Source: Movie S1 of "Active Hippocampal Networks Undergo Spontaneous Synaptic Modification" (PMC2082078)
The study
The authors use patch-clamp recording and calcium imaging in acute hippocampal slices from young rodents to study the neurons' own activity, without external stimulation, and ask whether and how it affects synaptic strength.

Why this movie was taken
It accompanies the paired patch-clamp recordings by viewing many neurons at once. The CA3 pyramidal cell layer of an acute slice was bulk-loaded with the calcium indicator Oregon Green 488 BAPTA-1 AM (shown in grey; brighter when calcium rises). In this study, rises in cell-body calcium are used as a reporter of trains of action potentials. For imaging, slices were perfused with pACSF, a bath solution with ion levels meant to mimic those in the living brain. Spinning-disk confocal, 40x water-immersion objective, captured at 10 frames per second; single panel. A text card naming the preparation is also part of the file. Rat or mouse is not stated for this movie; no clock or scale bar is seen in the frames supplied, and playback speed is not given.

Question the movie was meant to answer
How does calcium in individual CA3 neurons behave over time, and how does its timing compare between cells in the same slice?

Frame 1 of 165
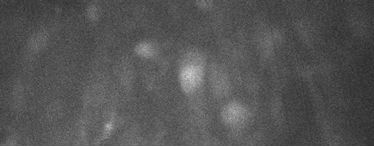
CA3 pyramidal neurons lie packed side by side in this slice, joined by recurrent excitatory collaterals and restrained by local inhibitory interneurons. Many can fire in bursts: sodium spikes and slower calcium currents keep the membrane depolarised long enough for several action potentials. Each spike opens voltage-gated calcium channels, and calcium entering the soma binds the indicator. Pumps and exchangers then clear it, typically over a second or so, so a spike train should appear as a fast rise and slower decay. With no stimulus and near-physiological ions in the bath, the experiment asks whether neurons generate such trains by themselves, and whether they do so together, as recurrent excitation could impose, or each on its own schedule.

At this moment the cells differ widely. Two rounded somata near the centre and a smaller one beside them are bright, while a neighbour lying between the two large ones barely exceeds the neuropil. Faint elongated profiles share roughly one axis, as expected for pyramidal cells and their dendrites. The bright cells may be mid-train, but uneven dye uptake, depth or raised resting calcium would look the same, and some could be interneurons or glia. Only change over time can separate these.

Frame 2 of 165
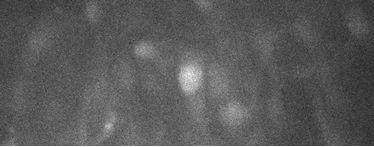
The CA3 neurons cannot be compared reliably over this step, because the first frame does not seem to run on into the second. The central soma shifts slightly and changes outline, losing a diffuse cap on one side as the process on the other becomes clearer, while contrast changes across the whole slice. No calcium signal would move a soma, so a break in the recording or its export is more likely than neurons taking up calcium here. The large neighbour and the smaller bright cell do not clearly dim.

One difference is larger than the general change. A soma near the far upper edge of the layer, barely visible before, is now distinct. It may hold raised calcium, as expected during or soon after a spike train, but its onset cannot be dated from this pair. A train would be supported if the soma now decays in place while its neighbours hold steady.

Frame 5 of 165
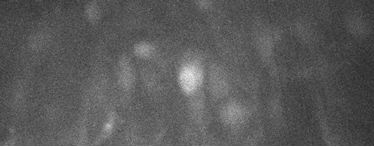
At least three CA3 neurons probably start spike trains together while others clear calcium from earlier activity. An elongated soma to one side of the bright central cell is barely above the neuropil at first, then becomes distinct over the last two frames, as expected if repeated spikes admit calcium faster than pumps and exchangers remove it. A triangular soma beyond the central cell brightens over the same frames, and a very faint soma between the elongated and central cells does so more weakly. Meanwhile the soma at the far upper edge fades progressively in place, as does a rounded soma at the opposite end of the layer. That meets the test set earlier and favours calcium decay over a focus shift.

The brightest soma and its large neighbour change little, so their brightness now looks more like dye load or raised resting calcium than a train in progress. Rises in some cells during decay in others argue against a burst of the whole layer, but three near-simultaneous onsets leave room for shared input or chance overlap.

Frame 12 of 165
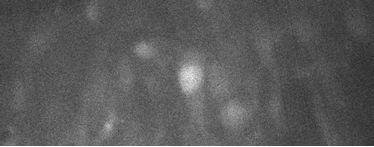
The elongated neuron beside the central cell has stopped its probable spike train and is clearing calcium. Its soma is brightest at the start of the interval, then fades gradually over several frames until it almost merges with the neuropil, losing about half its rise in four frames. Together with the earlier quick appearance, this gives the fast rise and slower decay expected when spike-driven entry ends and pumps and exchangers take over. The triangular cell clears calcium as well. The adjacent small bright soma and the central cell hold their shape and brightness, so focus drift or bleaching is an unlikely cause.

As these decays begin, an elongated soma at the opposite end of the layer brightens over about two frames and then fades, probably a train of similar size. Its peak, near frame 7, comes two frames after the first cell's, so the two overlap without coinciding. That favours separate firing schedules, but a sequence of two could also arise if one excites the other, directly or through intermediates. Repeated events would be needed to tell.

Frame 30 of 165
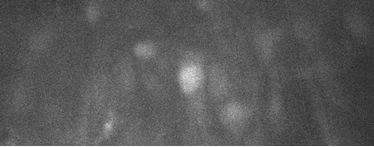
An elongated CA3 neuron near the small bright soma, apparently the one seen earlier, probably fires a second spike train. Its soma sinks toward the neuropil, becomes distinct in place around frames 23 to 24, dims within a few frames and is faint again by frame 30. A return after clearance suggests that calcium channels are reopened by a new bout of firing. Its unchanged position and the steady central and small bright cells argue against a focus shift.

Other neurons partly overlap with it. An elongated soma beyond the triangular cell and the far upper soma brighten at frames 21 to 22, and the rounded soma at the opposite end follows at 23 to 24, so shared excitatory input may recruit a subset. The elongated soma beside that rounded cell clears its earlier train and stays quiet.

The triangular soma keeps a schedule of its own: it brightens around frames 14, 22 and 30, about eight frames apart. Such regular repetition in one cell suggests intrinsic pacing, though a rhythmic input could also drive it. The picture is of repeated, loosely timed firing rather than one network-wide burst.

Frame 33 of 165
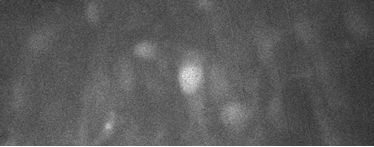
Several CA3 neurons probably begin spike trains together. At frame 33 the elongated neuron near the small bright soma, the elongated soma next to the triangular cell, the far upper soma, and both the rounded and the elongated somata at the opposite end all gain contrast within one frame. These cells span the whole field, so local spread from one neighbour is less likely than shared drive, although independent trains could meet by chance. For the first neuron this is a third train, well above the noise.

The neuropil and the central soma also brighten by one or two percent. That faint haze could report calcium in many dendrites and axons, or light scattered from the active cells.

Recruitment is still partial. The neuron between the two large somata does not join, and the triangular neuron sinks from its frame 30 peak, as does the thin profile below it, possibly its own dendrite or a second cell. Their opposite change argues against a focus shift or a change in illumination.

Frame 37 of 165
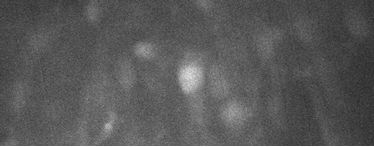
The neurons that rose together at frame 33 reach their peaks and begin clearing calcium. The elongated neuron near the small bright soma is clearest at frame 34, which confirms its third train, then fades in place. The elongated soma beyond the triangular cell, the far upper soma and the rounded and elongated somata at the opposite end peak around frames 33 to 35 and are fading by frame 37. The faint haze in the neuropil fades with them. Shared onsets within a couple of frames are stronger evidence of coordination than the shared decay, because clearance outlasts the spikes.

The triangular soma departs from the group: it brightens around frame 36 as the others decay, about six frames after its last peak, so its own rhythm continues almost undisturbed. The faint neuron between the two large somata shows no train. A partial group burst therefore subsides without recruiting every visible cell, which fits limited recurrent or shared drive held in check by inhibition, or chance overlap.

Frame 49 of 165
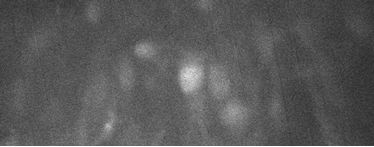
The faint neuron between the two large bright somata has probably just begun a spike train, the clearest onset so far. It stays close to the neuropil through frame 47, then by frame 49 its whole soma stands out in place. So abrupt a rise fits calcium channels opened by a burst of spikes. The two large somata on either side hold their outlines and brightness, so a focus shift is unlikely.

The elongated neuron near the small bright soma starts earlier. It fades to about frame 43, becomes distinct at frames 46 to 47 and is slightly weaker at frame 49, another bout of firing in this cell. The rounded soma at the opposite end and the triangular soma brighten a little earlier still, around frames 44 to 45, and are dimming by frame 49. The thin profile beyond the large lower soma brightens at frame 49. The other members of the frame 33 grouping stay quiet. Close but staggered onsets could reflect chance, shared drive or delayed excitation; they do not show a layer-wide burst.

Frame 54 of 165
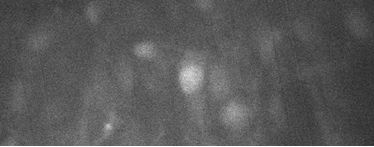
The neuron between the two large bright somata has probably stopped firing and is clearing calcium. Its soma peaks at frame 50, then sinks in place towards the neuropil by frame 54, completing the abrupt rise and slower decay expected of a spike train. The elongated neuron near the small bright soma fades over the same frames, so its latest bout also seems to be over. The large somata hold steady, which argues against focus drift.

As these cells recover, activity passes to others. The triangular soma peaks again around frame 52. Then the rounded and elongated somata at one end of the layer and the far upper soma at the other become clearer around frames 53 and 54, probably as new trains begin. Those three also rose together at frame 33, but then with the elongated neuron near the small bright soma, which is now decaying. Some shared or recurrent drive between subsets therefore remains possible, though a few coincidences could equally be chance.

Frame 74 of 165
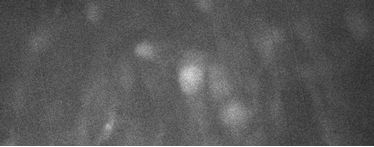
The elongated neuron near the small bright soma probably fires yet another spike train: its soma is faint at frame 57, distinct at frames 60 to 61, then fades in place until it nearly merges with the neuropil by frame 71. With peaks near frames 5, 24, 34, 47 and now 61, this cell fires repeatedly without stimulation, at uneven intervals.

It is not alone. The elongated soma beyond the triangular cell rises at frames 58 to 59, the triangular and rounded somata peak around frame 59, and the neuropil brightens faintly, as it did at frame 33. Yet the far upper soma and the elongated soma at the opposite end are then clearing trains begun around frames 53 to 55, so the membership differs from that earlier grouping.

Later the activity is scattered again. The thin profile beyond the lower soma brightens near frame 67, the far upper and rounded somata near frames 72 to 73, and the neuron between the two large somata starts a second train by frame 74. The triangular cell keeps brightening about every seven or eight frames, at 59, 67 and 74 to 75, faster and more regularly than any other cell here.

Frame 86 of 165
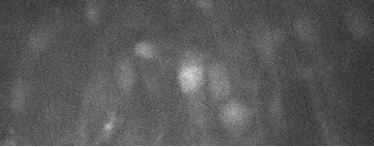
Several CA3 neurons probably begin spike trains close together, the broadest overlap so far. The neuron between the two large somata first clears calcium from its second train, fading from frame 75 to about frame 82, then brightens abruptly at frame 84. The elongated neuron near the small bright soma rises with it after a long quiet spell, as does the elongated soma beyond the triangular cell. The rounded and elongated somata at the opposite end and the far upper soma follow at frames 85 to 86, with a faint rise in the neuropil.

The large somata stay steady and the triangular cell is already dimming from its own peak at frame 82, so a general focus shift is unlikely and recruitment is partial. Five of these neurons also rose together at frame 33; this time the neuron between the large somata joins them. Such a repeat in widely spaced cells strengthens the case for recurrent excitation or shared input, and the spread of onsets over two frames would suit either a relay or loose common drive. Chance overlap of independently firing neurons is less likely than before but not excluded.

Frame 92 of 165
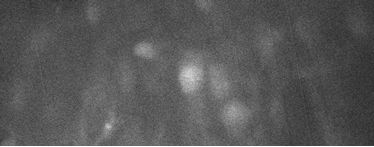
The neurons that rose almost together around frames 84 to 86 have mostly stopped firing and are clearing calcium. The elongated neuron near the small bright soma and the elongated soma beyond the triangular cell lead, since they began first, and both are nearly back to the neuropil by frame 92. The elongated soma at the opposite end and the far upper soma peak at frame 87, then decay. Once each decay begins it loses about half its rise in three or four frames, so the cells differ mainly in when their trains ended rather than in how fast they handle calcium. Because clearance simply follows near-simultaneous onsets, it adds no fresh evidence that they are coupled.

The neuron between the two large somata departs from the group. It climbs further to frame 88, dips at frame 90 and is distinct again at frame 92, so it probably fires more spikes before its calcium can clear, a longer or repeated train. The triangular soma also brightens near frame 90 on its usual schedule. The steady large somata argue against a focus shift. The grouping dissolves without spreading through the layer, leaving brief shared drive or chance overlap as explanations.

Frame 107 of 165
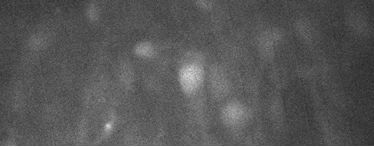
The neuron between the two large somata and the elongated neuron near the small bright soma probably fire new trains almost together. The first clears calcium from its prolonged firing, sinking by frame 99. Both then rise at frames 100 to 102 and fade in place by frames 105 to 107. They also rose close together around frames 46 to 49 and at 84, so shared input or a synaptic link is possible. The coupling cannot be strict: the elongated cell fired without its partner near frames 34 and 61, and the partner rose alone at frame 74.

Part of the wider group follows within two frames. The elongated soma beyond the triangular cell and the far upper soma both rise at frame 103 and peak near frame 104, while the thin profile beyond the lower soma brightens at frame 102. Delayed excitation could produce this order, but so could separate intrinsic firing. The elongated soma at the opposite end stays quiet, and its rounded neighbour brightens on its own near frames 98 and 107. The large somata hold steady, so a focus shift is unlikely.

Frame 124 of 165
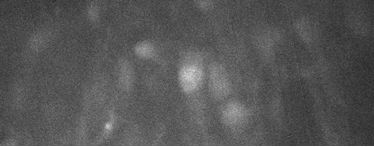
A broad group of CA3 neurons probably begins spike trains together around frames 112 to 113. The elongated soma at the opposite end, the elongated soma beyond the triangular cell, the rounded soma and the faint soma between the apparent pair rise first, and the far upper soma, the triangular cell and the thin profile beyond the lower soma are clear by frames 113 to 114. The neuropil brightens faintly with them, as at frames 33 and 86. The apparent pair stays out: the elongated neuron near the small bright soma is quiet and the neuron between the large somata barely changes. Partial bursts therefore recur with changing members, which suits loose shared or recurrent drive acting on neurons that differ in readiness.

The pair then separates before meeting again. The neuron between the large somata stands out at frames 117 to 118 while its partner stays faint, clears most of that calcium by frame 122, and rises again at frames 123 to 124. By then the elongated neuron is distinct, having begun at frame 122. The rounded soma and the elongated soma beyond the triangular cell overlap with them. Any link within the pair biases their timing at most.

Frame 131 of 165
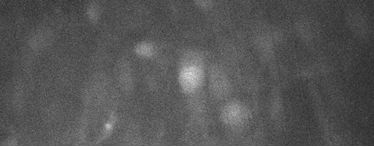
The four neurons that overlapped around frame 124 have probably all stopped firing and are clearing calcium. The elongated neuron near the small bright soma fades first, mostly by frame 127, and the rounded soma at one end dims over the same frames. The elongated soma beyond the triangular cell sinks towards the neuropil by frame 129. The neuron between the two large somata dims last and has almost reached its resting brightness by frame 131, as expected since it began a frame or two later and had not fully cleared its previous train.

The triangular neuron brightens again around frames 125 to 126 before weakening. The change is small, but it comes six or seven frames after its peak at frame 119, in step with its long-running rhythm, so a train is likely. By frame 131 the rounded soma and the thin profile beyond the lower soma start to brighten, but the overlap does not ignite the wider recurrent network. Shared decay alone does not show synchronous firing. The large somata hold steady from frame to frame, arguing against focus drift.

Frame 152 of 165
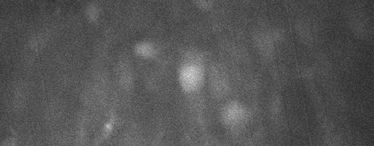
CA3 neurons keep firing in changing subsets, and one widely separated pair coincides again. By frames 134 to 135 the elongated soma at the opposite end of the layer stands out sharply in place, probably from a new spike train, and the far upper soma is clear a frame or so later. Both fade at a similar pace and are close to the neuropil by about frames 139 to 140. They also rose together around frames 33, 54, 86 and 113. The faint soma between the elongated neuron and the central cell brightens around frame 136, as it did at frames 55, 87 and 112. Weak shared drive or a multisynaptic link is possible, but similar firing intervals could also keep independent cells in step for a few cycles.

Other neurons follow different schedules. The rounded soma peaks near frames 132 and 143, and the triangular cell near 133, 141 and 148. The elongated soma beyond the triangular cell peaks at frame 142, then decays. The elongated neuron near the small bright soma stays faint until frame 152, when it probably starts another train. Its occasional partner between the large somata stays quiet throughout, further weakening the case for tight coupling.

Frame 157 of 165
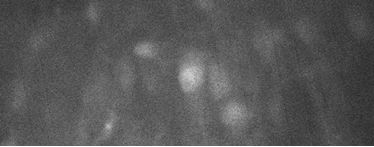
A partial group of CA3 neurons probably fires together again, as around frames 33, 86 and 113. The neuron between the two large somata stays faint through frame 155, then rises quickly at frames 156 and 157, as expected when a burst of spikes opens its calcium channels. The far upper soma leads it slightly, emerging at frames 154 to 155. At frame 157 the elongated soma beyond the triangular cell, the elongated soma at the opposite end and the faint soma beside the central cell brighten at once, with a slight rise in the neuropil.

The elongated neuron near the small bright soma starts well ahead: it is clearest around frames 153 and 154 and is already clearing calcium as the others rise. The steady large somata and the slightly fading rounded soma argue against a focus shift.

This recurrence strengthens the case for loose shared drive or delayed recurrent excitation within a subset, with onsets spread over about five frames. Still, cells with similar firing intervals could realign by chance, and these combinations broke apart in between.

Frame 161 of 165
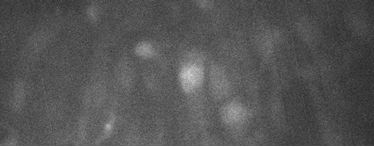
The neurons of the latest loose grouping have mostly stopped firing and are probably clearing calcium. The neuron between the two large somata is still distinct at frame 158, then sinks in place towards the neuropil by frame 161. Its rise took about two frames and its fall is more gradual, again as expected when a short spike train ends and pumps and exchangers take over. The elongated soma beyond the triangular cell and the elongated soma at the opposite end reach their peaks at frame 158 and then decay, the latter staying visible longer. The far upper soma, which began earlier, is nearly gone, and the elongated neuron near the small bright soma, which led the group, is now very faint.

The triangular cell may be starting to brighten at frame 161, on its own schedule, but no other cell clearly rises as these decay. Like its predecessors, this grouping subsides without recruiting the whole layer. That fits limited shared drive checked by inhibition, or overlap of cells firing on their own, and decay alone cannot choose between them. The steady large somata argue against focus drift.

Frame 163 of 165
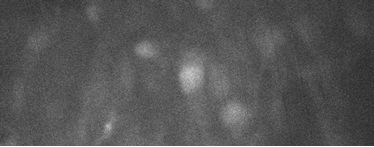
The rounded neuron at one end of the layer is probably starting a new spike train while the recent grouping clears calcium. Its soma is barely above the neuropil at frame 161, then gains contrast in place over the next two frames, a rise as large as its earlier ones that fits spike-driven calcium entry. The elongated soma below it at the same end fades meanwhile, so these near neighbours move in opposite directions, which a focus shift or shared brightness change would not easily produce. The triangular cell also brightens, peaking at frame 162, seven frames after its last peak.

The neuron between the two large somata continues its slow decay, and the elongated soma beyond the triangular cell weakens slightly. The rounded cell rises only as the grouping subsides. Delayed excitation could recruit it, but it rose within the groupings at frames 33, 86 and 113, and otherwise it has brightened about every ten frames, most recently near 143 and 154. Its own firing schedule therefore explains this train better than a fixed relay.

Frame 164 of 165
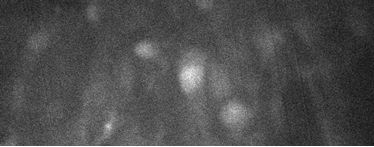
The CA3 neurons show no clear new spike train over this single step. The rounded soma at one end of the layer stays distinct, so its latest train has neither begun an obvious decay nor measurably grown beyond what the change in image contrast allows. The neuron between the two large somata is still faintly visible, consistent with late clearance, but one frame is too short to measure its slow decay.

The central and lower large somata look brighter, but they do so together while grain and contrast sharpen across the whole field and the darker tissue becomes darker. This is more likely an image-encoding change than calcium entering both cells, and it gives no evidence of shared firing. The quiet step leaves the earlier picture standing: individual neurons fire repeatedly on their own schedules, some of them overlap in recurrent partial groupings, and no visible burst recruits the whole layer.

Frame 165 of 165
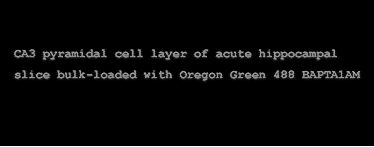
The recording of the CA3 neurons has ended. The last frame is only the card naming the bulk-loaded slice, so the loss of signal says nothing about calcium, and the decay of the rounded soma's last train is not seen.

Across the movie, several neurons repeatedly show quick calcium rises and slower decays, probably spike trains generated without stimulation. Each has its own tempo: the triangular cell brightens about every seven or eight frames, the rounded one about every ten, the elongated one at the opposite end about every 25, and the neuron between the large somata at very uneven intervals. Partial groupings recur near frames 33, 86, 113 and 157, but each leaves cells out and none becomes a layer-wide burst. That fits intrinsic firing biased by weak shared or recurrent input, but imaging alone cannot identify the coupling. Bulk loading also labels cells indiscriminately, so the steadily bright somata could be heavily loaded or unhealthy neurons, interneurons or glia. Paired recordings would be needed to test whether such trains change synaptic strength.

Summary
CA3 pyramidal neurons are joined by recurrent excitation and restrained by inhibition, and many can fire bursts. Each spike admits calcium through voltage-gated channels, and pumps and exchangers then clear it. Several neurons repeatedly show the expected signature without stimulation: a rise over about two frames and loss of half of it in three or four, roughly 0.3–0.4 s at the capture rate. The elongated neuron near the small bright soma peaks around frames 5, 24, 34, 47, 61, 85, 102, 123 and 153. The neuron between the two large somata is silent until frame 49, then fires around 49, 75, 84–95, 101, 118, 124 and 157. The triangular cell brightens about every 7–8 frames throughout, the rounded cell about every 10, and the elongated soma at the opposite end about every 25. Partial groupings form near frames 33, 86, 113 and 157, with changing members and a faint rise in the neuropil, and subside without recruiting the layer. The first frame looks like one from the end of the recording, so the step from frame 1 to 2 says nothing about activity. The card at frame 165 ends the recording. If every captured frame is shown, the imaging lasted about 16 seconds.

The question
The movie answers most of it. Calcium in individual neurons rises and falls repeatedly, each cell at its own tempo. Timing mostly differs between cells: the elongated neuron peaks near frame 61 while its occasional partner is quiet, the partner rises without it at frames 75 and 118, and the triangular cell keeps its rhythm through most of the groupings. After local background is removed, the traces of nine cells are only weakly correlated on average (about 0.09). That is not full independence, however. Groupings of five or more near-simultaneous onsets occur more often than when the same traces are shifted at random in time. CA3 neurons imaged in living mice also show co-activity above chance [PMC8387150]. My reading is mostly asynchronous, self-generated firing with loose, partial coordination, never a burst of the whole layer. Faint signals, few cycles and the absence of spike recordings limit it.

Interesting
1. Cells keep very different tempos side by side, and some are regular: the triangular cell varies by only about a tenth around its 7–8 frame interval, while the neuron between the large somata is highly irregular. In a model of CA3 bursting, T-type calcium current starts the burst and a calcium-activated potassium current supplies slow negative feedback [PMC2323611]; different balances of such currents could set these tempos, or the fast regular cells could be interneurons. Confidence is good for the tempos, low for the cause. Blocking synaptic transmission, then the candidate currents, with cell-type labelling, would test it.

2. The groupings near frames 33, 86, 113 and 157 share the elongated soma at the opposite end, the elongated soma beyond the triangular cell and the far upper soma. By contrast, the apparent pair made of the elongated neuron and the neuron between the large somata coincides no more often than chance would predict. The faint neuropil rise could be calcium in many fine processes or scattered light; a lamp change is unlikely because other bright structures do not brighten in proportion. Confidence is moderate that coordination exists, low about its source. Longer recordings with and without synaptic blockers would test it.

3. The central and lower large somata stay bright without large transients. The central one dims by about a tenth over the movie and shows small rises of a few percent at the groupings, which may be its own calcium or haze from its neighbours. They could be unhealthy, heavily loaded, glial or weakly active neurons, or calcium could be near the range where the indicator saturates. Evoked spikes, a glial marker and a lower-affinity indicator could separate these.

